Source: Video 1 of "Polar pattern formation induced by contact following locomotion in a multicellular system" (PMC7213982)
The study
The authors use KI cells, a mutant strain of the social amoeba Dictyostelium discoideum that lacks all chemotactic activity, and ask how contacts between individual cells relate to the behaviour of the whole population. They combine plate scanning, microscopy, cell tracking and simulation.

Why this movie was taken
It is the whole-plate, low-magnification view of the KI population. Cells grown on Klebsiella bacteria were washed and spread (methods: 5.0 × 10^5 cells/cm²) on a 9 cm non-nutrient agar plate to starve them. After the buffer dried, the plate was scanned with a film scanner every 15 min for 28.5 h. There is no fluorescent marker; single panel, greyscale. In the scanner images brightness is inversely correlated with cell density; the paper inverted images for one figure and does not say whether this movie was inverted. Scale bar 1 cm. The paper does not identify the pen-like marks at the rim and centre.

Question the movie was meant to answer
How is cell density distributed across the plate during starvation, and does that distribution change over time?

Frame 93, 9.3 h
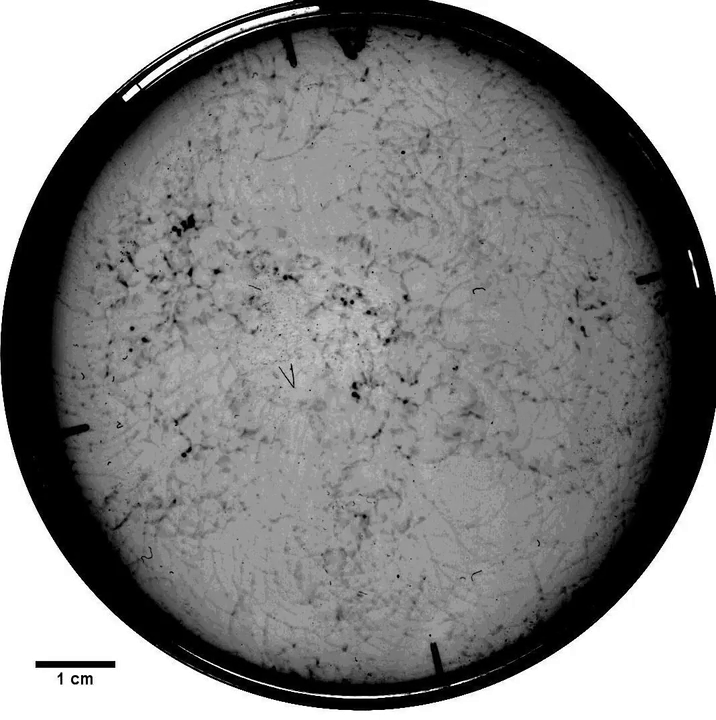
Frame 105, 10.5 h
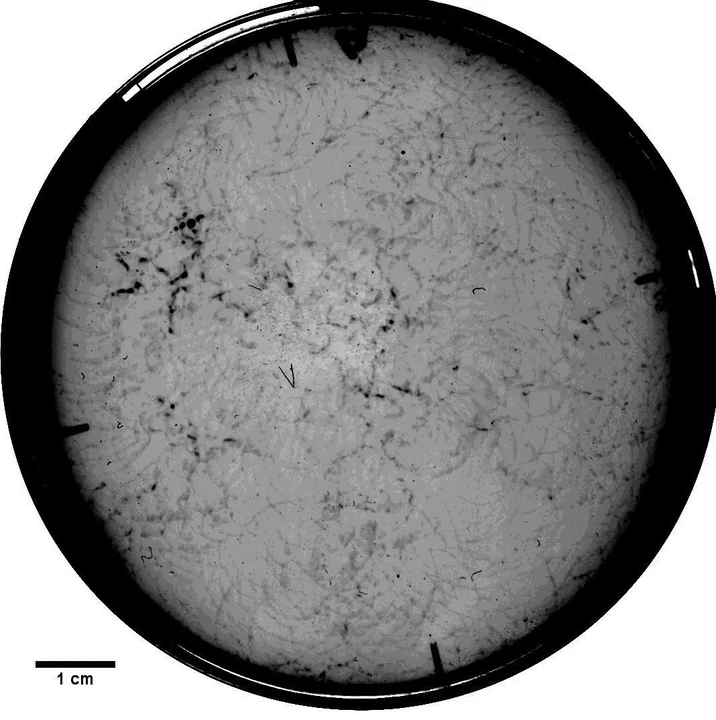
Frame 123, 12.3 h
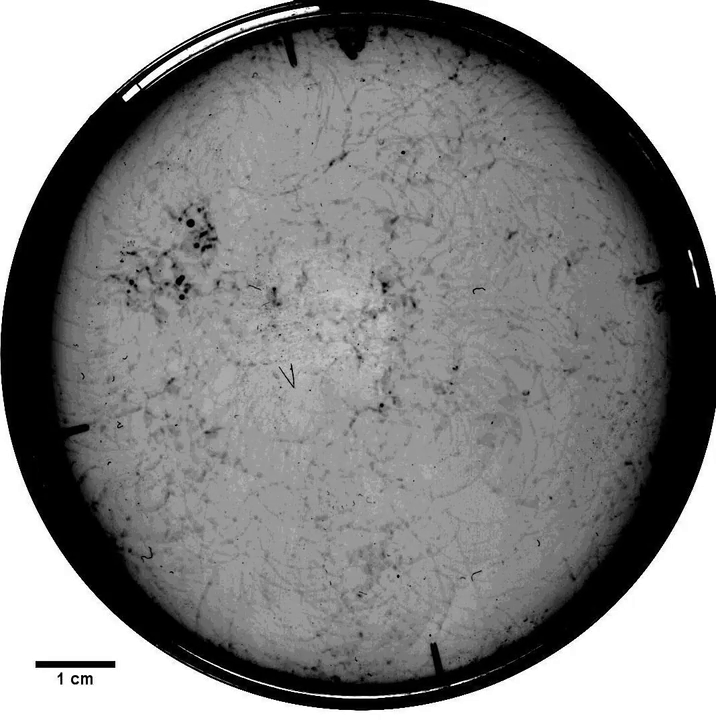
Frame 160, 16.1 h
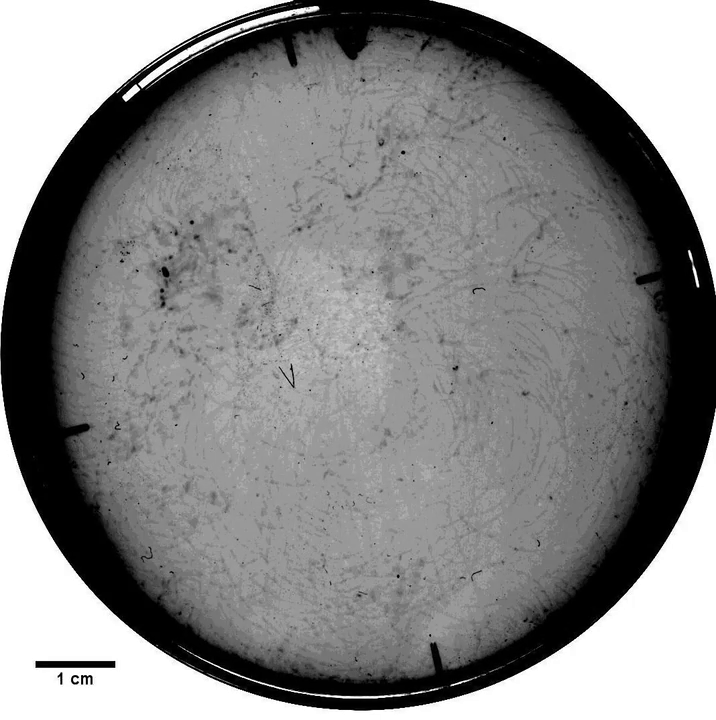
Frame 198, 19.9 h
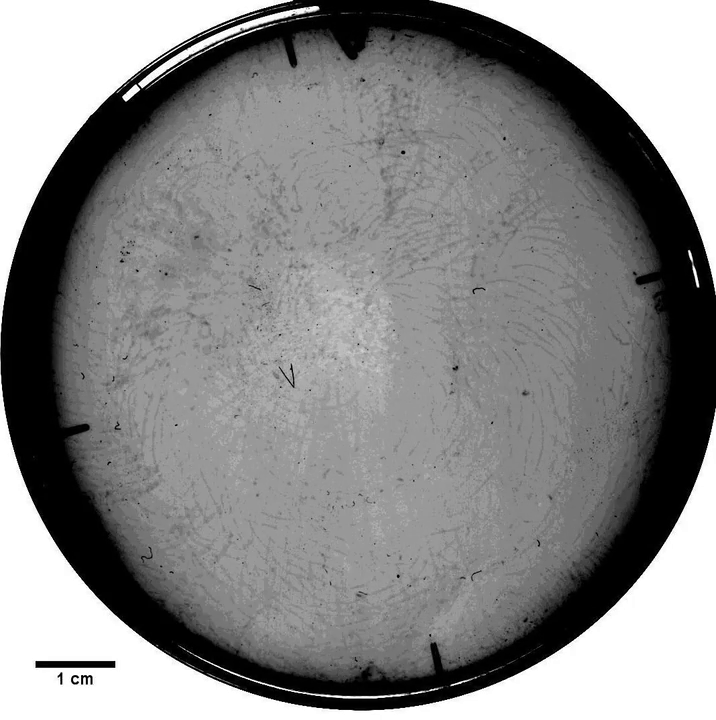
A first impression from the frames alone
Round knots stay pinned in place and shrink concentrically to a dot while bands travel around them. Seen: in the close-ups each knot keeps its position to about 0.1-0.2 mm for 3-6 h while nearby bands move about 1.5 mm per hour. Each stays round and smooth-edged while it shrinks. By eye, the second falls from just under 1 mm across at 17.1 h to about 0.3 mm at 19.9 h, with a nearly steady loss of diameter. Neither bursts or drifts. Inference: steady loss of radius points to cells leaving only from the perimeter, at a rate set by the edge rather than by knot volume. Cells that crawl at band speed without moving the group must have cancelling directions, so a rotating mill or an inward-facing cluster would fit. A passive dead clump should not shrink this way. Tighter packing or thickening into a mound is an alternative, because the scan saturates in the knots.

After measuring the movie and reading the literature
Amoeba knots stay put, shrink and vanish
On one dish of slime-mould amoebae that cannot follow chemical signals, dense crowds gathered into round, motionless knots about a millimetre wide, and the 11 knots that could be followed shrank over one to five hours instead of drifting off with the moving bands.

KI cells cannot chemotax and are said not to aggregate. What cannot be decided here comes first: no movie shows a knot's thickness, its cell number or its cells, and the one available test for escaping cells was negative, since darkness around knots A and B falls rather than rises.

What is seen is robust. On the crowded flank, dense segments run together between about 9 and 11 h and round up into black knots about 1 mm across. Knot A shrinks from 1.2 mm to a dot between 11 and 16 h, knot B from 1.1 to 0.3 mm between 16.25 and 19.75 h; each is gone at the next scan. Twelve tracks at 11 sites pass the filter for round, lasting objects, and all 11 sites stay put and shrink. The filter matters: it rejects anything moving at band speed, and most of the 1672 linked tracks are too brief or small. Still, median drift is 0.06 mm/h, while bands travel at roughly 1.4-2 mm/h.

The first reader's loss law is not supported. B's diameter falls faster and faster; its area falls steadily (R2 0.998 against 0.980 for radius). Area beats radius in 8 of 11 tracks, volume beats radius in only 6 of 11, radius is best in 2, and A is undecided. Steady area loss fits a dome losing cells at its rim, but also an evenly lowering dome or a drying drop. So rim loss remains a plausible inference, not a finding.

When the last dot goes, no dark clump remains at the 8 sites tested. Six of 8 are then among the palest tenth of local patches; 2 of 8 are ordinary, and after an hour only 2 of 8 remain clearly pale. This argues against compaction at constant cell number, or drying of a cell-laden drop, as the whole story.

The tgrB1-null plate has no knots at the KI threshold, but it is brighter, and at higher thresholds three small tracks persist, two of them shrinking. It is one plate of each strain with possibly different density, so a need for TgrB1 is only suggested. Rotation is untested; the authors' model yields round, direction-sorted clusters at highest zeta, but no text read ties these to this movie.

Nearest opened work reports brief clusters in KI band collisions and oxygen-limited Dictyostelium domains that shrink when deprived. What is left as new is the long-lived, pinned, vanishing knot in KI cells, on one plate. Confocal or side-view imaging of a knot with a few labelled cells would decide the cause.

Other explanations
1. Rotating mill or inward-facing cluster as internal state: about 0.3. For: the authors' model gives round, direction-sorted clusters at highest zeta. Against: nothing measured; a jammed heap would be pinned too. Compatible with rim loss.
2. Compaction or thickening only: about 0.1. For: early rounding of B, 16-17 h. Against: the dark signal disappears entirely.
3. Oxygen-driven escape as the driver: about 0.25. Known for Dictyostelium domains under liquid; not tested here, and these cells are on open agar.
4. Drying or absorption of a liquid drop, which also gives linear area: about 0.15. For: the law fits; frame-1 dark spots fade early in both KI and tgrB1-null plates, and one tgrB1-null spot shrinks from 20 to 8 px. Against: knots appear hours later by fusion of moving dark segments, and a cell-laden drop should leave a stain.
5. Threshold artefact on a fading blurred spot: <0.05; edge width of B is constant and the centre stays saturated until the last scans.
6. Bands stripping cells in steps: about 0.15; no large step in B, but 15 min sampling could blur it, and A's outline is disturbed by neighbours.

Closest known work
Nearest opened: PMC3725511 (Kuwayama and Ishida 2013, passages): same KI-5 strain; colliding bands coalesce as clusters, then separate; excess density prevents bands; band size and number fall with starvation; no aggregation. Left as new: long-lived (1-5 h), pinned, round knots and their shrinkage to nothing. Its videos were not available, so knots may be visible there.
PMC9925768 (2023, passages): Dictyostelium form compact domains of about 100 um by adhesion against oxygen-driven escape, and shrink when oxygen is lowered. Differs: under liquid, steady at fixed oxygen, ten times smaller, no KI mutant.
PMC7213982 (source, opened): same movie; bands; simulated dense clusters only.
PMC8378850 and PMC8881282: search abstracts only; an outward-moving ring of cells in low oxygen, and theory of contact communication.

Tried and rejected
Constant radius loss: worse than area in 8 of 11 tracks, worse than volume in 6 of 11, but best in the 2 early ones of 18-26 scans. Exponential: best in 1 of 11, an incomplete fragment of A; also best for A at threshold 100. Exported cells as a growing dark halo: opposite sign in 2 of 2 knots. Universal rate: area loss ranges 0.18-0.48 mm2/h. Universal pale patch: weak in 2 of 8, and mostly gone within an hour. Strict absence in tgrB1-null: not at higher thresholds. Drift, repeated frames and threshold choice do not explain the shrinkage. A first profile script failed at knot B and was rerun.

